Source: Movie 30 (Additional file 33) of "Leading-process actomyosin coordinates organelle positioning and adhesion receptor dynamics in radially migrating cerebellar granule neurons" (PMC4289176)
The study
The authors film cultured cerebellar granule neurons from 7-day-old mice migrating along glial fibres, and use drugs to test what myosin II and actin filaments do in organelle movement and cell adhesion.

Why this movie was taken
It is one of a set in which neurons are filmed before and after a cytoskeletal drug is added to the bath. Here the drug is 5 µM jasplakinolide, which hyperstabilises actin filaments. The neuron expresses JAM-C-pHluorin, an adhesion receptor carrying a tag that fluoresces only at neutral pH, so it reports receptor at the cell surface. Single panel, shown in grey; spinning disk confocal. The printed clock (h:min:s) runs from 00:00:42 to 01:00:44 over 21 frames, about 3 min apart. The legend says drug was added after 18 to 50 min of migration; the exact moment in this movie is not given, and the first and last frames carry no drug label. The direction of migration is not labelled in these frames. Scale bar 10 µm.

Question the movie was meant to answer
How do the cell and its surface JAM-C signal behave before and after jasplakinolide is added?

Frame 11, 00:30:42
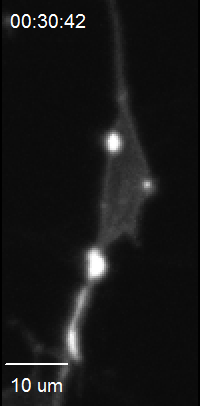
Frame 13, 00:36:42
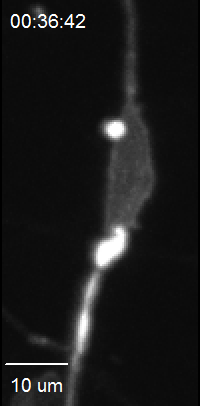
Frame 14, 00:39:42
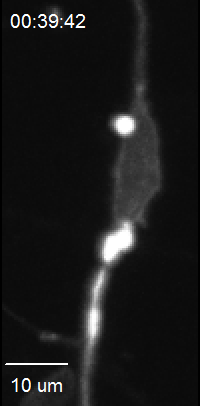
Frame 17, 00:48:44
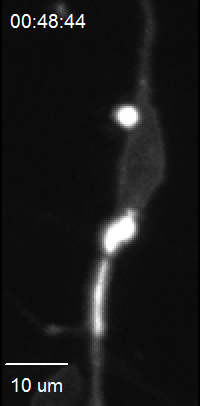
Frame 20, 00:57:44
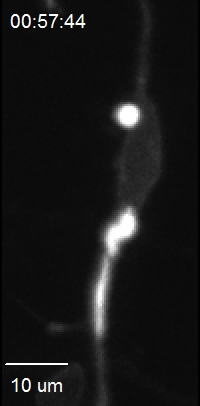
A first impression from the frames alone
The flank JAM-C cluster rounds up first, then enlarges while diffuse surface signal falls. Seen: the cluster is a streak along the migration axis during advance and an oval during the stall. It becomes nearly circular in the step to 33:44, when the front protrusion is lost. Most of its growth follows over about the next 10 min, and it then changes little, while diffuse signal on this soma and the neighbouring process declines. Inference: rounding may report loss of directed tension on the contact, with later growth as receptor is trapped faster than it leaves. If so, shape and amount are separate responses to the drug. Uncertain: the cluster is saturated, so focus or brightness could inflate its area, although bleaching should shrink it.

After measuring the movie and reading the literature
One adhesion spot rounds, then brightens, after drug
In one neuron, a streak of surface adhesion protein becomes a round spot at about the time an actin-freezing drug is added and then slowly doubles in apparent brightness while the rest of the cell surface dims, but none of five other spots in three other drug movies does both, and the first step coincides with a brightness jump seen in all four movies.

Three tests this claim needs cannot be run here: vehicle addition, unsaturated z-stacks, and more JAM-C cells in jasplakinolide. The one test that could be run, repetition, went against it: 0 of 5 clusters tracked in three other drug movies show the full sequence.

What is seen, in one cluster of one cell, is this. While the neuron advances, a JAM-C patch on its rear flank is elongated along the migration axis, with an aspect ratio of 1.29-3.42. Figure 9B labels 30:42 as the last pretreatment frame, so 33:44 is probably the first after drug. There the patch is nearly round (1.11) and it stays so. Simulated gain, or blur that preserves the bright core, does not round the earlier streaks this far. But rounding began one frame earlier (1.69 to 1.29), and at fixed threshold it comes more from widening than from shortening, so contraction of the contact is not established and a roll of the soma remains possible.

The enlargement needs rewording. The spot is clipped, and its growing outline matches a brightness gain of 1.17-fold at 33:44, 1.94-fold at 42:44 and 2.41-fold at the end. The first value lies within pre-drug scatter. The gain slows but does not stop. Brightening is supported; spreading is not.

The first reader missed a jump. At 33:44 total signal rises 38%, across soma, process and front clusters. Steps at drug addition occur in all four drug movies, and the Methods exclude such time points from the acute migration analysis because of focus errors and movement. The diffuse fall begins from this peak, though it ends about 30% below the steady pre-drug level. After the step the flank cluster brightens while front clusters and diffuse signal dim, which a global artefact alone does not predict.

Elsewhere, a JAM-C cluster in blebbistatin grows without rounding, starting before drug, and another shrinks and elongates. A Cadm3 cluster in blebbistatin becomes round while shrinking. In jasplakinolide, one Cadm3 cluster neither rounds nor grows and one becomes less elongated while shrinking. Nothing here is a signature of jasplakinolide.

The likeliest reading (about 40%) is that arrested actin lets the contact relax and retain or collect receptor. Cause and mechanism are untested. The paper's slower JAM-C exchange fits slower turnover, though its authors infer reduced recruitment. They call post-drug adhesions static and do not mention the change that Figure 9B shows. The nearest opened paper reports more cadherin at fly contacts in jasplakinolide. What remains new is one rounding-then-brightening JAM-C patch.

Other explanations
Not exclusive; they can add.
1. Addition artefact (pH, medium, focus or re-acquisition) inflating a saturated spot. Seen: total signal steps up at addition in 4 of 4 movies (main +38%; Movie 29 160 to 229; Movie 31 147 to 186; Movie 32 245 to 272). Methods exclude time points 26-32 min of acute movies because of focus errors and cell movement on drug addition. Cause of the step untested. Against as whole explanation: gain goes on from 1.17x to 2.41x while everything else dims. Contributes at frame 12: 85%; explains all: 20%.
2. Soma roll or recoil turning a contact face-on, or a bleb or ball of membrane at the flank. For: the soma reverses after frame 12, the spot bulges past the outline, and the short axis widens. Against: continued gain after the cell has stopped. No z data. About 25%.
3. Gain or blur making a streak look round. Tested: gains of 1.2-2.4 leave frames 9-11 at AR 1.29-1.75 at threshold 120; blur to sigma 2 leaves 1.21 or more; sigma 3 brings frame 11 to 1.15 with the bright core lost. Anisotropic or projection effects not tested. About 10%.
4. Bleaching or endocytosis explaining the diffuse fall independently. Pre-drug signal is flat, but blocked supply could unmask bleaching; signals also fall after the step in Movies 29 and 31, which supports this. About 50% as contributor.
5. Coalescence of puncta. Small puncta fade around frame 12; no merger into the flank cluster seen. About 10%.

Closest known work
PMC3817131 (opened), the nearest: jasplakinolide raises DE-cadherin at contacts in Drosophila amnioserosa, with taller junction renderings, more even staining and less redistribution, suggesting inhibited removal; with DMSO controls. Same: more adhesion receptor at contacts after actin stabilisation. Differs: cadherin, epithelium, fixed tissue, more even and not focal. PMC4289176 (opened): same cell and drug; static adhesions and slower FRAP. What is left as new: the rounding-then-brightening sequence of one JAM-C patch with falling diffuse signal, n = 1. Abstracts only: PMC12350915, PMC9299298, PMC3215179. PMC3613698 not available. Eight searches run; none returned JAM-C rounding, which is not proof of absence.

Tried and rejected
Missing frames at drug addition: the printed clock of this movie is regular. Display rescaling: background stays 12-13. Simple defocus as cause of growth: fitted amplitude rises at nearly constant width, trailing-process width changes only 2.31 to 2.44-2.47 px, a small widening that I cannot exclude as mild defocus. Gaussian integrated intensity (15k to 40k) and a diffuse-to-cluster mass balance were not relied on, because they extrapolate through a clipped core. My earlier argument that the patch contracts along its axis was dropped: area-based axes and moments show mainly widening.

